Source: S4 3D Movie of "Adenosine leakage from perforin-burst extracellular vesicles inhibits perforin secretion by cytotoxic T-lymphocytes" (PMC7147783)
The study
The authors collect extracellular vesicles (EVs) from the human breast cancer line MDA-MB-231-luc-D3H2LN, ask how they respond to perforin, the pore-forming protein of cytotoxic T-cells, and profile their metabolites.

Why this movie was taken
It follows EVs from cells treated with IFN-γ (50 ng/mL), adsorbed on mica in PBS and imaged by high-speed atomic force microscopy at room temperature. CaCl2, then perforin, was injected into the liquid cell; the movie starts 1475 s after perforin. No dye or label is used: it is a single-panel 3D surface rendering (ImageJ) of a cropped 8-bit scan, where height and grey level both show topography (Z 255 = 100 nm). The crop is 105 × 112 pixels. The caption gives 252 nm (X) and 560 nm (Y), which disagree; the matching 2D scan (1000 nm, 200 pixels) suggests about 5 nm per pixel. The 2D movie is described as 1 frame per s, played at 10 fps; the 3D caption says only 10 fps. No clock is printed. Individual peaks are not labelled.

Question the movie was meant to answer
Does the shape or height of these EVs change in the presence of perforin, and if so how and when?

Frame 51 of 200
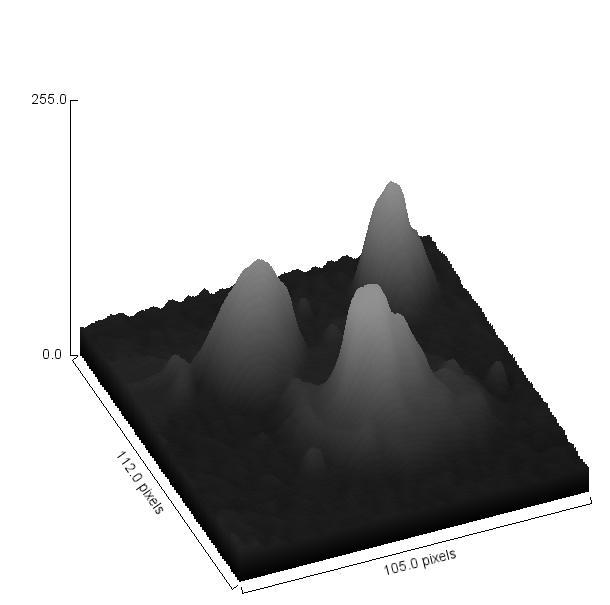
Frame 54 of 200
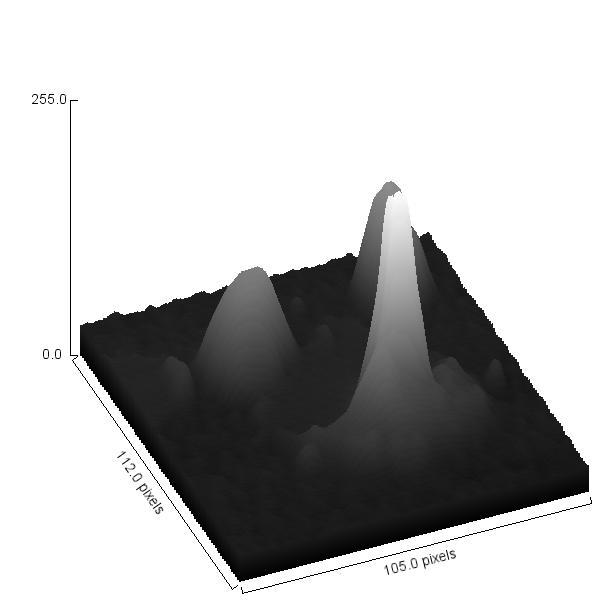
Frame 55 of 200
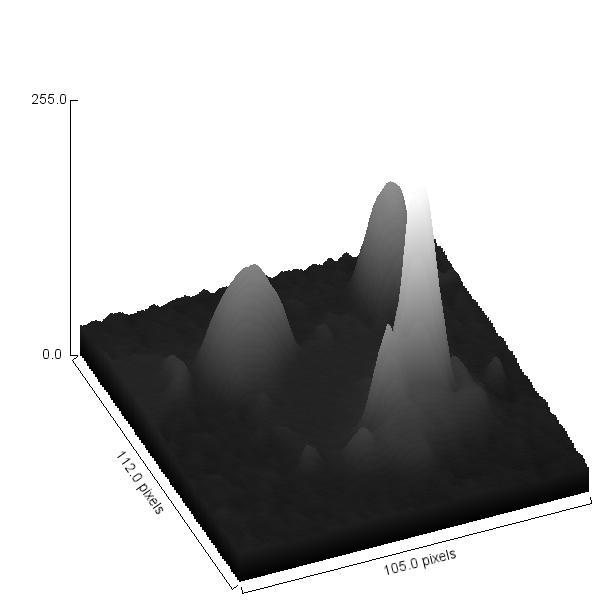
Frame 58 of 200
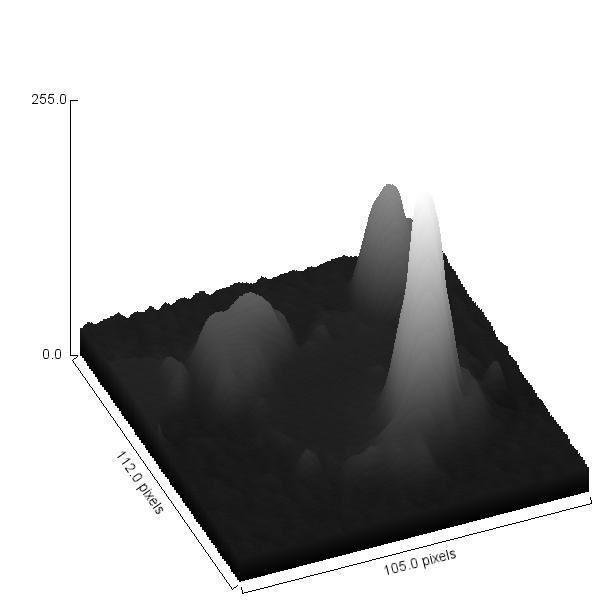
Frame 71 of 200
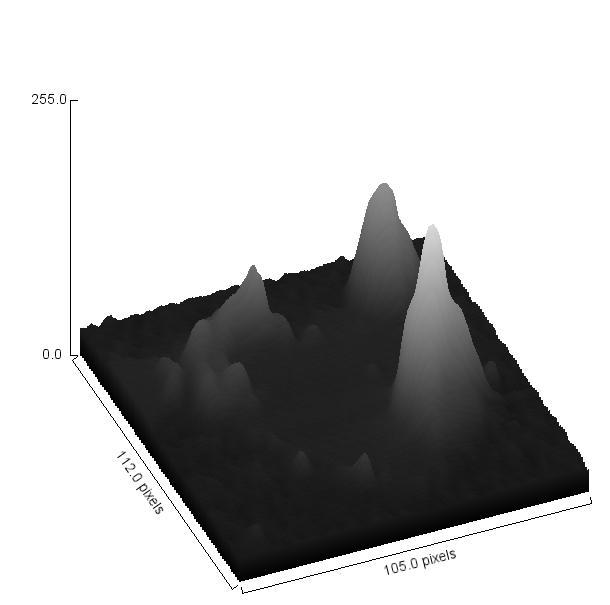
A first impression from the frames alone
A bursting vesicle doubles in height and leaves a compact body instead of flattening. Seen: a broad cap tears on one side at about frame 51. A narrow column then rises within 1-3 frames to near the height ceiling, moves away from the cleared side, and settles by frames 63-71 into a compact heap whose girth lasts to frame 200. The notes estimate a volume loss of over 60% while peak height about doubles. Established: a pore-opened vesicle on mica is usually expected to flatten into a patch. Inference: the strongly flattened sac may have lost its adhesion and rounded up into a smaller resealed vesicle. Alternatively, an outer envelope may have burst around a pre-existing inner or overlapping body, since a tall centre on a broad skirt is visible from frame 1. A crumpled pile swept up by the tip is the main rival.

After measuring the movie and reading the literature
Burst vesicle leaves membrane patch and tall heap
When this one tumour-cell vesicle tore open, it left a flat patch about one membrane thick on the mica and a tall heap at one side that slowly shrank; the heap is probably gathered membrane, not a resealed vesicle, but that was not tested.

One large vesicle on mica opens at its upper edge about 50 s into the movie and sends up a tall column. This happened in 1 of 6 bursts measured. Why it rose, and whether perforin or the tip drove it, cannot be tested here: there are no force curves, no trace/retrace scans, no unclipped heights and no perforin-free movie of this sample.

The 3D rendering exaggerates, because its height follows the average brightness of a false-colour scan. On the 2D green channel, which runs roughly evenly along the printed bar, the peak is 57-59 nm before the tear, at least 88 nm (clipped) at frames 54-58, 84 nm by frame 66 and 70 nm at the end. So it rises at least 1.5-fold and ends about 1.2-fold. The body covers 10-19 scan lines, and an intact neighbour stays at 50-52 nm.

The first reader's 'instead of flattening' is wrong. The cleared ground stands about 3 nm high, like two older patches nearby, and keeps the old outline. A tongue of similar thickness later spreads outside it while the heap falls from about 480,000 to 320,000 nm3, although the patch's growth accounts for only part of that loss.

A thin patch follows 5 of 6 bursts, and the remnant shifts right in 4 of 6. Volume per unit of old upper surface is 8.3 nm early and 5.4 nm late for this heap, against 11.9, 8.3 and 6.1 nm for the open remnants in S2 and S3. The heap is thus no bulkier than those; it sits on a smaller base. This favours gathered membrane over a resealed vesicle, but all values exceed a bare bilayer and tip broadening was not measured, so fluid or cargo is not excluded.

Two bursts do not fit neatly. The S4 neighbour leaves almost nothing in its footprint, and the S5 top-left vesicle sinks to a mound with no cleared patch in 4 s. Slow height loss also occurs without perforin in S1.

The tip may help: the shift is mainly along the fast-scan axis, and the authors say AFM settings destroyed EVs. Ploughing by the slow scan is less likely, since a burst caught mid-frame suggests an upward scan while the front retreats down; that rests on one field.

S2A Fig pictures this vesicle, spike included; the text reports only bursting, and S3 Fig gives only diameters. Giant vesicles are known to rupture into patches with excess membrane. What is left is a height and volume time course of one EV.

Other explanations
(a) Tip-gathered membrane (about 45% as a contributor, overlapping with the best explanation; about 20% as sole cause). For: the net shift is mostly along the fast-scan axis, with right-pointing streaks and a beaked heap like debris elsewhere; remnants shift right in 4 of 6 bursts; the authors say AFM settings could destroy EVs. Against simple ploughing by the slow scan: one burst caught mid-frame (S5 frame 141: new heights in rows 4-26, old in rows 27-30) indicates the scan runs upward, and S4 frame 50 agrees, while front and heap move down. That direction rests on one field; tests in S2 and S3 were not decisive. One old patch has its crescent on the left. Trace/retrace is missing.
(b) Resealed smaller vesicle (about 10%). For: a compact body lasting over 130 s, with volume above the membrane budget, especially early. Against: steady loss of height and volume, a shouldered, beaked shape, spreading of the patch, and no more volume per surface than the open remnants in S2.
(c) Pre-existing inner or overlapping body (about 15%). For: a tall lump on a skirt from frame 1, which no other burst vesicle shows so clearly and which could explain why only this one made a column. Against: the lump reached only 58 nm, is cut into by the front at frames 51-54, and moves; the later body is taller and narrower.
(d) Imaging artefact such as feedback overshoot (about 5% for the whole column; may add to the clipped peak at frames 53-58). Against: 10-19 scan lines, over 130 frames. No trace/retrace to settle it.

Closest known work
Nearest opened: PMC9097520 (passages): giant lipid and polymer vesicles rupture on glass into circular or heart-shaped patches, with excess membrane as protrusions or multiple bilayers when there is no room to unfold. Same: rupture to a patch plus surplus membrane. Differs: giant synthetic vesicles, no perforin, no nanoscale height time course. PMC4841516 (passages): HS-AFM of listeriolysin O eating back supported bilayers from edges, with the fate of retracting lipid stated as undetermined. Same: edge retraction. Differs: flat bilayers, another protein. PMC7147783 (source, passages): the same event pictured, reported only as bursting. PMC6037701 (abstract only): annexins fold or roll free-edge patches; a possible mechanism, untested here. PMC6804747 (abstract only): AFM of perforin pores in cell membranes. Left as new: the height and volume time course of one EV's heap, and patch spreading as it shrinks.

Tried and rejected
Reading height from the 3D grey was rejected because it follows the colour image's RGB mean; the first attempt included white background and was redone. S5 as an independent repeat was rejected for pixel identity with S4. A single-line streak was rejected by row count, and a global gain change by an intact vesicle steady at 50-52 nm. Not everything is steady, though: another intact vesicle falls from 32 to 26 nm, and S1 peaks fall from 57 to 45 nm without perforin, so slow height loss alone cannot be credited to perforin or to draining. Row-difference tests of scan direction in S2 and S3 were not decisive. In a check the pre-burst peak of the S5 top-left vesicle and footprint-based values are threshold dependent; its 'thin' pixel fraction was 0.00, so its thin height is not used. A literature search for the same heap after EV rupture on mica found none, but it was limited to open titles and abstracts.

